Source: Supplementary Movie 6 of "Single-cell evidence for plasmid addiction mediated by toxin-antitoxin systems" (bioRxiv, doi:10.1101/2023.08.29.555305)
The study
The authors built a system to remove a mini-F plasmid on demand. Arabinose induces the I-SceI endonuclease from a second plasmid (pSce), and I-SceI cuts its site on the mini-F. They follow single cells whose mini-F carries different toxin-antitoxin systems under their native control.

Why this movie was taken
It is one of a series, each with a different toxin-antitoxin system. Here the mini-F (pNF04 derivative) carries hok-sok from plasmid R1: hok encodes the toxin, sok the antitoxin RNA. Strain FN053 (MG1655 background) grows in a microfluidic chip perfused from time 0 with MOPS medium, 0.4% arabinose and chloramphenicol. Single panel, phase contrast with fluorescence overlay. Green: SopB-mNeongreen, whose foci mark the plasmid (may look yellow over red). Red: HU-mCherry, marking the chromosome. The strain also carries a sulA-bfp SOS-response reporter (fire colours in the related figure); whether it is displayed here is not stated. One frame every 15 min; printed clock 0 to 16 h. Scale bar length not stated.

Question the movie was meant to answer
What happens to the cells' growth, division, appearance and fluorescence over time under plasmid-curing conditions when the plasmid carries hok-sok?

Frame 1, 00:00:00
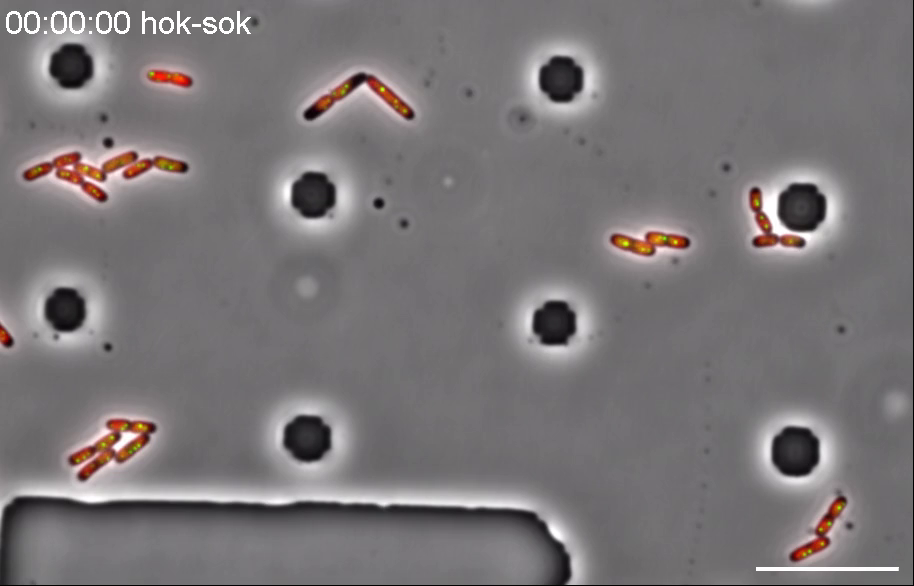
These E. coli still carry their mini-F and appear to be growing normally. SopB binds the plasmid's centromere-like site, and with the SopA ATPase it spreads sister copies along the nucleoid so that each daughter inherits one. Nearly every cell shows this, with one to several SopB-mNeongreen foci lying over the HU-mCherry-labelled chromosome. The cells are mostly short, phase-dark rods in end-to-end pairs and microcolonies of up to about eight, as expected from recent divisions. The population is not uniform even before curing: one pair is longer, with nucleoid-free ends in one of its cells, and a solitary cell is already filled with unusually bright HU-mCherry and carries small SopB spots along its edge. That solitary cell may be sick or arrested before the plasmid is cut.

Hok is a small membrane toxin. In other work, Sok antisense RNA lasts only about 30 s while hok mRNA lasts for hours, so Sok must be continually transcribed from the plasmid to keep hok silent [PMC7337300]. Arabinose has only just arrived: I-SceI should cut mini-F, and RecBCD probably degrades the linear DNA. Sok would then vanish first, freeing hok mRNA for translation, which is known to collapse the proton motive force [PMC7821729] and leave phase-pale "ghosts".

The test is whether losing foci under native hok-sok control merely slows growth, blocks division or kills cells. This frame shows no lysis or emptied cell, so it serves as the plasmid-bearing baseline.

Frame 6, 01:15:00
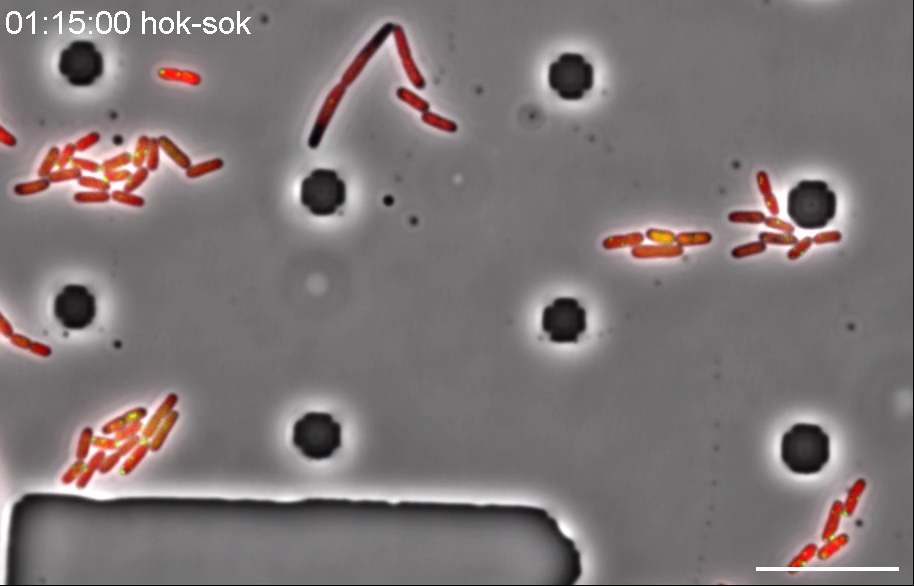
The cells are losing mini-F but still growing and dividing. Bright SopB-mNeongreen foci persist for the first half hour, then most give way to a diffuse glow between about 00:45 and 01:00, when the number of bright foci falls to under a third of its 00:15 level although the cells have multiplied. This fits I-SceI cutting the plasmid and its degradation removing SopB's centromere-like site, so that freed SopB spreads through the cell, probably on the nucleoid. Diffuse signal varies between sisters and lineages, as expected if leftover SopB is being diluted by growth. A few small spots at 01:15, some near cell ends, could be surviving plasmid or SopB clusters.

Hok has not visibly stopped growth: the upper-left colony has gone from about 8 to about 16 cells, and no cell turns phase-pale. This lag is plausible because Sok must decay and stable hok mRNA must mature before translation. Two cells depart from the pattern. The solitary cell with bright HU-mCherry neither grows nor divides and keeps its SopB spots throughout, which supports the idea that it was already arrested. The long cell turns diffuse like the others but elongates strongly without dividing, keeping nucleoid-free ends, while its partner divides.

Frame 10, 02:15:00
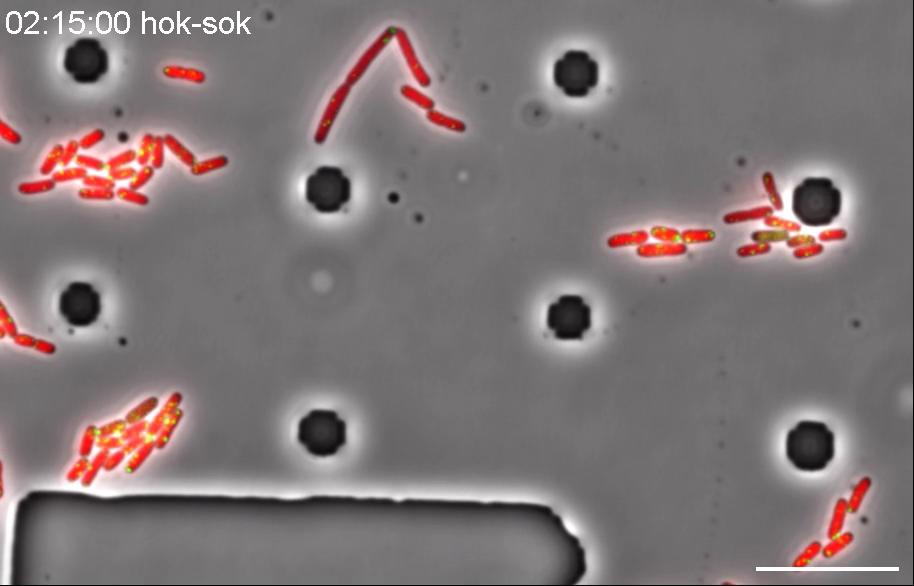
Growth stops in nearly the whole population between 01:15 and 01:30, probably because Hok is now active. The long cell's steady elongation ends in that single interval and its ends then draw back slightly, as a loss of turgor would produce. Most cells keep their number from 01:15, apart from a late division in the colony beside the pillar. An SOS division block alone should leave cells elongating, so this arrest fits Hok collapsing membrane potential and ATP supply.

The cell interior changes at the same moment. HU-mCherry spreads into the long cell's formerly nucleoid-free ends at 01:30, as their strong phase density eases, and it brightens and fills most other cells by 02:15. Nucleoids probably decondense or release HU; mCherry already made but still maturing, no longer diluted by growth, could add brightness.

Diffuse SopB also gathers into several small spots per cell, many at the edges: bright spots more than double by 01:30. Cells losing an empty-vector plasmid in the paper's control movie keep growing and form no such spots. TisB, another small membrane toxin, depletes ATP and gives about three protein aggregates per cell within an hour [PMC11575346], so these are probably aggregates rather than regained mini-F. A few cells stay diffuse at first and follow later, so the response is slightly staggered. By 02:15 one cell beside the pillar is beginning to dim.

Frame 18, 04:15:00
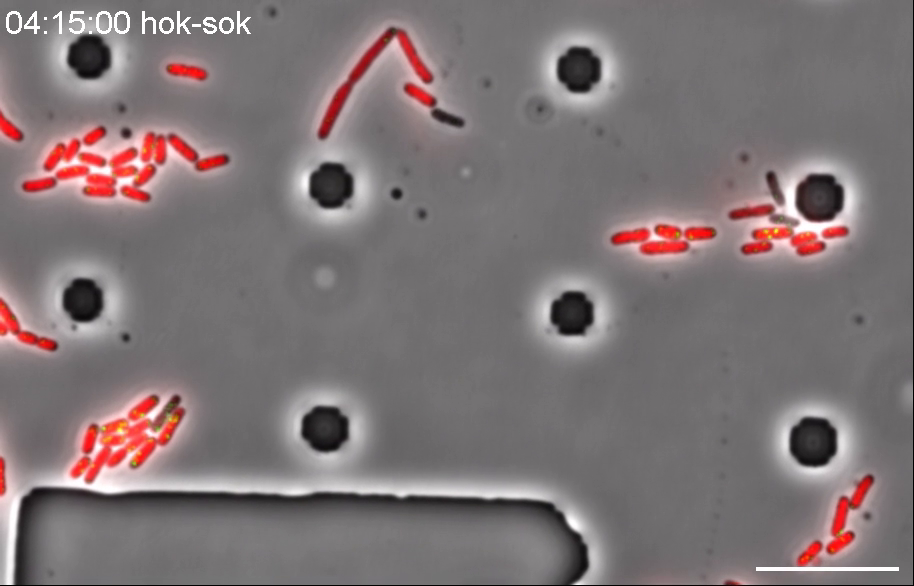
The arrest is now giving way, in a minority of cells, to loss of cell contents. Almost no cell grows or divides over these two hours, but four lose their HU-mCherry one at a time: one beside the pillar by 02:30, its neighbour by 03:00, the outer cell near the long cell from about 03:30, and one in the lower-left colony by 04:00. Adjacent cells stay bright, so bleaching cannot explain it. A faint HU-mCherry haze also appears outside the first emptying cell and strengthens from 02:15 to 03:00, while remote background stays clean. The protein therefore leaves the cell rather than merely being degraded inside it, so the Hok-damaged envelope has probably ruptured, perhaps releasing DNA too.

Each emptied cell keeps its rod outline, as expected if the peptidoglycan wall survives. They differ in phase density: one is pale and ghost-like, while others remain dark, so content loss may be partial. SopB spots persist in at least two of them, supporting aggregates or retained protein rather than intact plasmid. From about 03:30 a small HU-bright body is visible against the flank of one lower-right cell that is still full, possibly a membrane bleb holding escaped cytoplasm.

The late cells with diffuse SopB have now formed spots and filled with HU-mCherry, so the staggered response is nearly complete. SopB spots fade in many intact cells, perhaps through proteolysis or bleaching without new synthesis.

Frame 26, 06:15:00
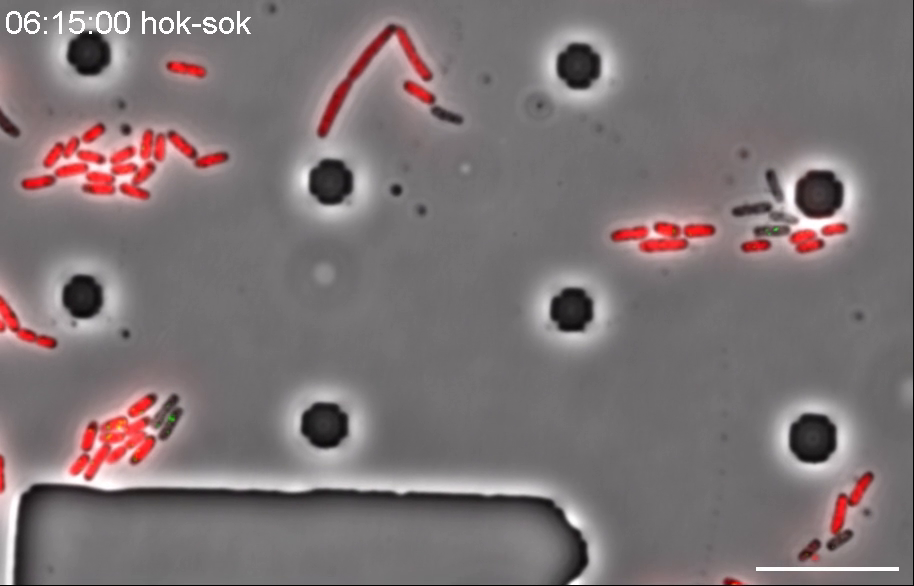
Arrested cells keep dying one by one, with no visible growth or division. Six more lose HU-mCherry: two beside the pillar by 04:30 and 05:00, one next to the earlier emptied cell in the lower-left colony by about 05:15, one at the left edge mainly between 05:15 and 05:45, and two neighbours at lower right. Some empty within a frame or two, suggesting abrupt envelope failure. The two lower-right cells show the contrast: one fades over about an hour from 04:15, more like a slow leak, while the other stays bright to 06:00 and has lost most of its signal by 06:15. The small HU-bright body on that second cell's flank does not empty with it, as expected of a sealed-off bleb, though debris that took up HU is possible.

Bright SopB spots remain in two newly emptied cells after HU has gone. A soluble or released protein can leak out, whereas large SopB aggregates, or SopB bound to retained material, probably cannot. This further weakens the idea that the spots mark intact plasmid, though it does not exclude it. Cells that emptied earlier beside the pillar are turning paler in the middle with denser poles and patches, resembling the polar-dense ghosts described for Hok [PMC7337300].

Losses cluster among neighbours, while the large upper-left colony remains intact. Related cells may share similar hok mRNA doses or envelope damage, but this is a guess. Cells still holding HU-mCherry are not necessarily viable; none resumes growth.

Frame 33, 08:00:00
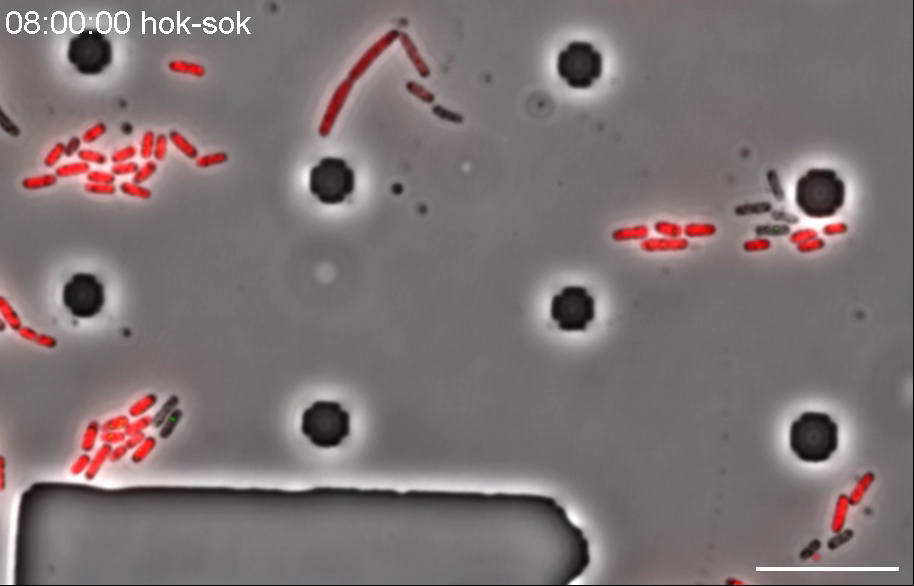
Hok-arrested cells keep failing, but more slowly and sometimes only partially, and none visibly grows or divides. Beside the long cell, the short neighbour starts losing HU-mCherry around 07:00 and still holds a faint, patchy remnant at 08:00; the thinner cell at the long cell's tip dims over roughly the same period. The gradual decline suggests a slow leak through a damaged envelope, with the remnant perhaps HU still bound to DNA. The long cell itself keeps most of its signal. One cell in the large upper-left colony also fades gradually from about 06:30 and is clearly dim by 07:15 to 08:00, ending that colony's fully intact state, while its immediate neighbours stay bright. This argues that failure is timed cell by cell, even among relatives.

SopB spots have mostly faded in the lower-left colony, but they persist in two emptied cells, one there and one beside the pillar, hours after HU has gone. Slow loss or bleaching without new synthesis probably explains the fading, so it need not mean further plasmid loss, while the lasting spots fit SopB held in aggregates or on retained material.

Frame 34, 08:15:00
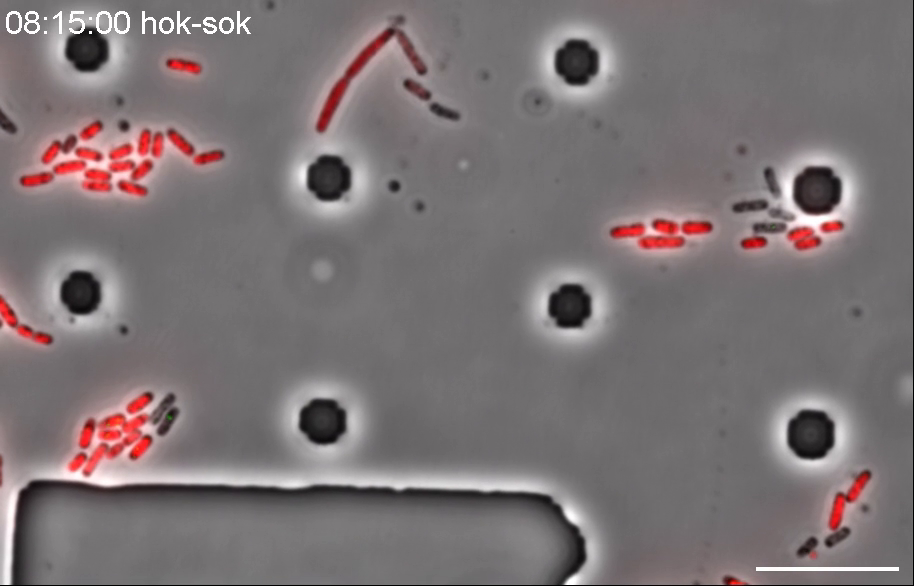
The arrested population is essentially unchanged over these 15 minutes: no cell visibly grows, divides or newly empties. The damage, probably from Hok, therefore leaves cells in a lasting non-growing state, with envelope failure following later and at different times in different cells rather than as a synchronous wave. Most cells still hold HU at this stage.

The two leaking cells beside the long cell still hold faint HU-mCherry, so the last of it leaves slowly, perhaps because some HU stays bound to DNA. The emptied cells keep their rod outlines, consistent with an intact wall. One emptied cell in the lower-left colony and one beside the pillar each retain compact SopB signal in the same place, although bright HU neighbours keep only a few weak SopB spots. That stability fits an aggregate or SopB held on retained material, but cannot tell these apart. Bright HU shows only that the protein is retained, not that these cells could recover.

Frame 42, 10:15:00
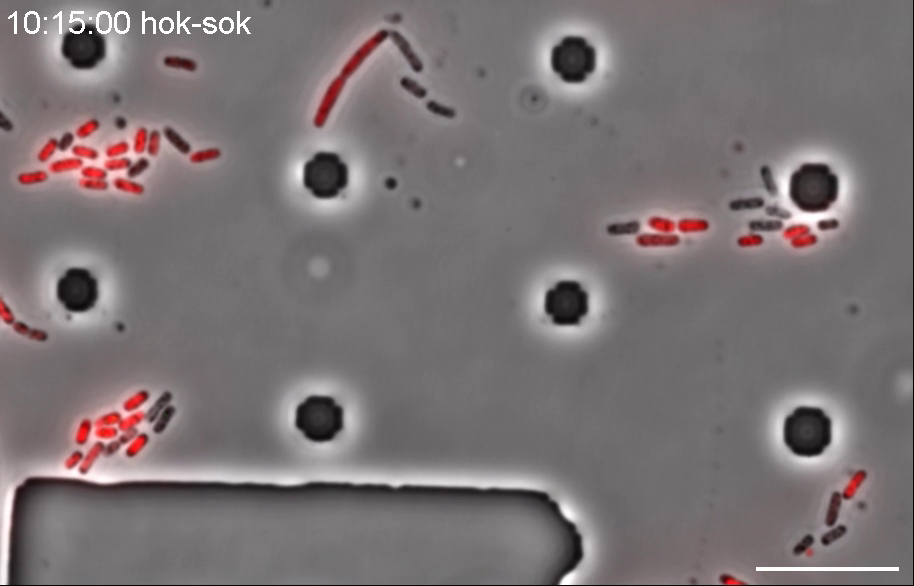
Envelope failure picks up again among the arrested cells, and none grows or divides. Roughly eight more cells lose most of their HU-mCherry. In the four-cell group near the pillar, the end cell empties between 08:30 and 09:00, mostly in one frame, and its long neighbour dims only at 10:15. The outermost cell beside the pillar and two cells in the large upper-left colony drop around 09:45 to 10:00. A lower-right cell, the solitary cell and one inside the lower-left colony fade more gradually, and the left-edge chain also dims. Both abrupt rupture and slow leak therefore probably continue, while bright neighbours argue against bleaching.

The emptied rods are also shrinking: by 10:15 several well-isolated ones are about a quarter to a third shorter than at arrest, whereas a neighbour still full of HU in the four-cell group has shortened by only about a tenth. Loss of turgor and contents would let the elastic wall relax, and this is more than the fading of a reporter.

The two cells beside the long cell have now lost nearly all their remaining HU, so that retention was temporary. The SopB spots in the emptied lower-left and pillar cells are also gone, so they were not permanently trapped; bleaching, breakdown or release could explain this. Arrest looks increasingly like delayed death, though many cells still hold HU.

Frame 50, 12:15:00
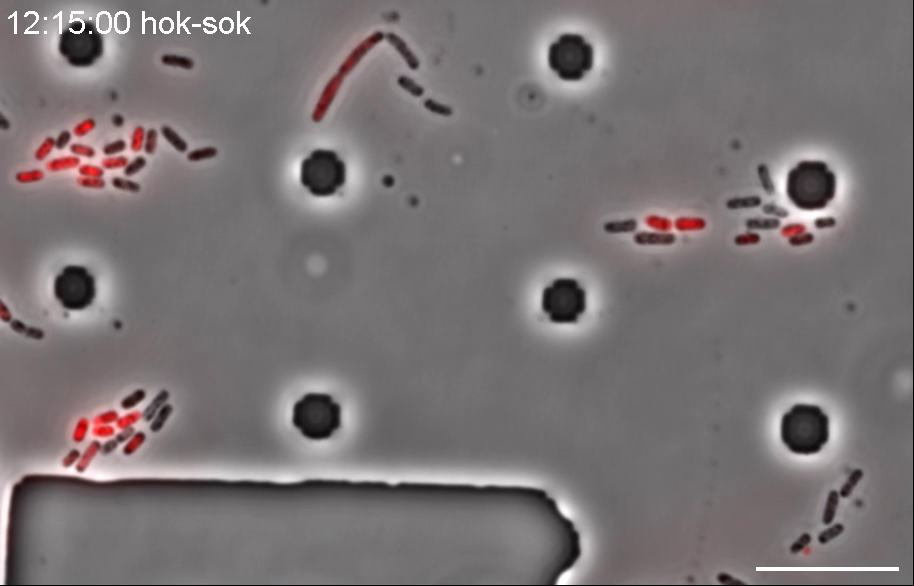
The arrested population keeps losing its contents, and with no visible growth or division, only about a third of the cells now hold strong HU-mCherry. The last bright lower-right cell empties mainly between 10:30 and 11:00, so that group is now dark apart from the small HU-bright body on one cell's flank. The long cell in the four-cell group, already dimming, is dark by about 10:45. In the upper-left colony one central cell drops between 10:45 and 11:15 and one at the edge between 12:00 and 12:15. The uppermost lower-left cell drops sharply around 11:30. The upper-left colony's outlying cell instead fades over more than an hour, two cells beside the pillar dim over one to two hours, and the long cell and left-edge chain also dim slowly. This fits a weakened envelope that either gives way suddenly or leaks, although HU breakdown could contribute to slow fading.

Emptied cells remain as shortened rods, many with a paler middle and denser poles, so HU loss does not require collapse of the wall. Some cells that still hold HU have shortened too, so retained HU does not mean an intact, turgid cell. With no recovery about 11 hours after focus loss, the arrest looks effectively irreversible here, and it remains unclear whether the remaining cells are alive.

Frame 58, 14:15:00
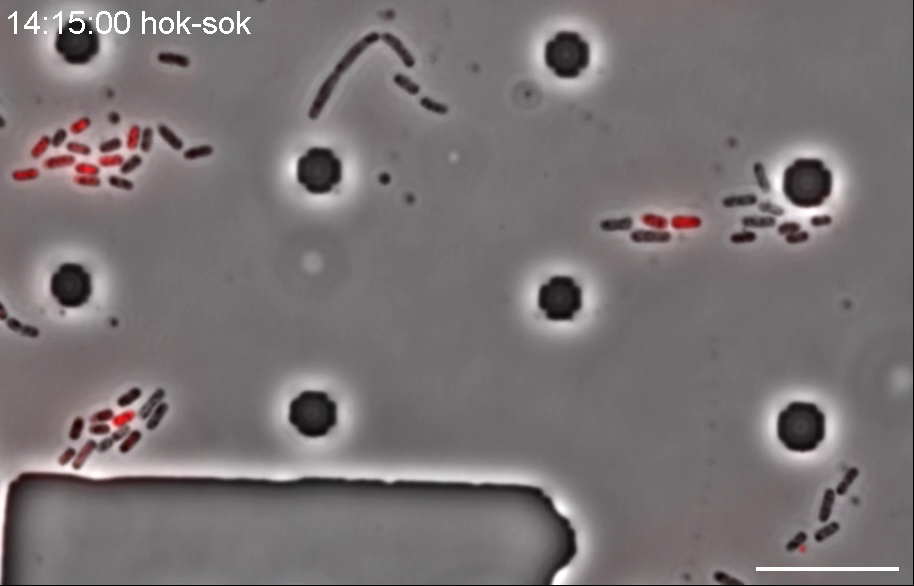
The Hok-arrested cells keep failing without any growth or division, and the lower-left colony now shows a near-synchronous burst. Three adjacent cells there keep strong HU-mCherry until 13:30, then lose most of it by 14:00, though not all in the same frame, while the cell touching them stays bright. That contrast argues against bleaching or a change in illumination. Shared ancestry could have given these cells similar hok mRNA doses and envelope damage, or one cell's failure might have stressed its neighbours. Yet the last bright cell beside the pillar, far from this colony, also empties between 13:30 and 14:00. A chip-wide disturbance or plain chance could therefore explain the coincidence too, and the movie cannot separate these.

With that loss the pillar group has no strong HU left. The long cell instead dims progressively and is nearly dark, consistent with a slow leak or HU breakdown. The emptied cells still keep shortened rod outlines, so the wall probably outlasts membrane failure. Strong HU remains mainly in the upper-left colony, which dims only modestly, and in two cells of the four-cell group.

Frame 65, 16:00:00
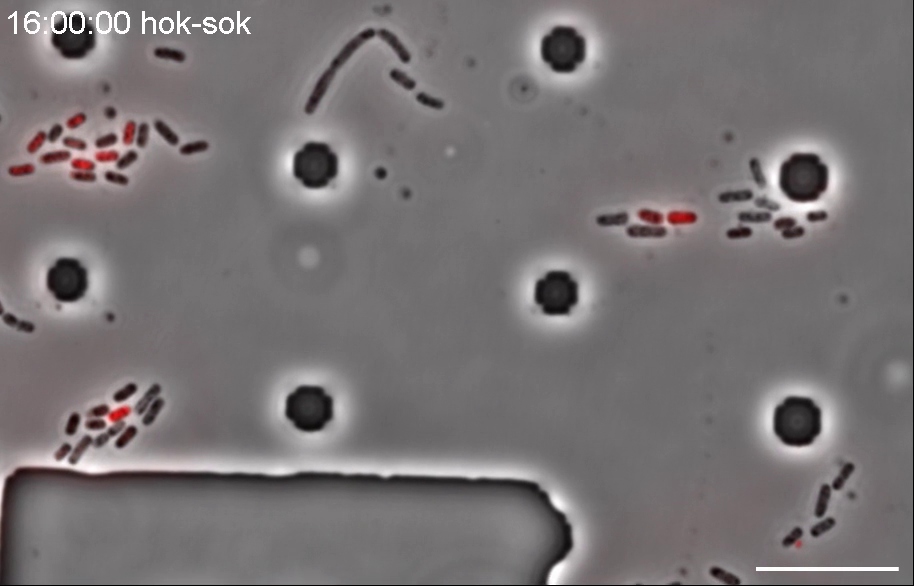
The arrested cells change little in this last stretch: none grows, divides or suddenly empties, and HU-mCherry only fades slowly. Several cells in the upper-left colony dim gradually, as do the faint remnants in the three lower-left cells that failed together. Meanwhile their bright neighbour and the end cell of the four-cell group hold strong signal to 16:00, as does the small HU-bright body beside the emptied lower-right cell. Slow leakage or HU breakdown without replacement would explain the fading, though such mild, shared dimming could include bleaching.

Losing mini-F under native hok-sok control therefore ends here in lasting arrest and delayed loss of contents without bursting: the emptied cells remain as shortened rods, many denser at the poles. In the paper's control movie, cells that lose an empty-vector plasmid keep growing and fill the chamber, so focus loss and the curing treatment alone do not stop growth. This supports Hok, made from the stable mRNA once Sok is no longer replenished, as the cause, with early membrane damage and final envelope failure hours apart in different cells. The movie shows no regrowth or return of clear plasmid foci, but cannot say whether the last HU-bright cells are viable. No sulA-bfp signal appears at any time, though arrested cells may be unable to make BFP, so this does not exclude DNA damage.

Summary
Mini-F carries hok-sok. While the plasmid is present, unstable Sok antisense RNA blocks translation of stable hok mRNA; after loss, Sok should decay first and free Hok, a membrane toxin. At 00:00 nearly all cells carry SopB foci over compact nucleoids, apart from one solitary, HU-bright cell that never grows. Most foci turn diffuse between about 00:45 and 01:00, as expected if I-SceI cutting leads to plasmid degradation. Growth continues until about 01:15, with the largest colonies roughly doubling, then nearly stops by 01:30. From that same frame HU-mCherry brightens and fills the cells, and SopB gathers into small spots, probably aggregates rather than restored plasmid.

From 02:15–02:30, arrested cells lose HU-mCherry one by one or in small groups, some within a frame or two, others over hours, and a faint HU haze outside emptying cells shows that the protein leaks out. Emptied cells remain as rods but shorten, several by about a quarter to a third, and many become paler with denser poles, like Hok ghosts [PMC7337300]. About a third hold strong HU at 12:15, and only a few at 16:00. No recovery is visible.

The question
Under curing conditions with hok-sok, cells lose clear plasmid foci, grow for about another half hour, then stop nearly together and do not visibly resume. Their fluorescence redistributes, then disappears cell by cell, without bursting. This is lasting arrest with delayed loss of contents, not merely slower growth or a division block with continued elongation.

The movie answers the descriptive question clearly: 00:00 against 01:15–02:15 shows focus loss and arrest, and 02:30–16:00 shows staggered emptying. The cause needs a comparison, and the paper's empty-vector movie supplies it: those cells lose their foci on a similar schedule, keep dividing and fill the chamber. Hok is therefore the likely cause, though a hok-inactive mutant would be the tighter test. No sulA-bfp signal appears here, while it is plain in the empty-vector, ccdAB and parDE movies; SOS does not visibly drive this arrest, but cells that cannot make protein could not report it. Viability cannot be judged.

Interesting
1. HU-mCherry fills cells as growth stops, including the long cell's nucleoid-free ends within one 15 min frame. Nucleoids may decondense or release HU after energy collapse; delayed mCherry maturation and reduced phase density could add brightness. The redistribution is fairly certain, its cause is not. A DNA stain plus a membrane-potential dye would order the events.

2. SopB goes diffuse, then forms spots, many peripheral, more than doubling the bright spots by 01:30, and some outlast HU in emptied cells by hours. Empty-vector cells form none after focus loss. Aggregation after energy loss is plausible, as reported for the membrane toxin TisB [PMC11575346], with moderate confidence; residual plasmid remains possible. An aggregate marker such as IbpA, or SopB in cells lacking its centromere site, would discriminate.

3. Emptying spans over 11 hours, yet three adjacent lower-left cells fail together between 13:30 and 14:00, as does one distant cell beside the pillar. Inherited hok mRNA dose, local stress, a chip-wide disturbance or chance could contribute, with low confidence. Lineage tracking with propidium iodide, tested against shuffled failure times, would separate kinship from proximity and chance.

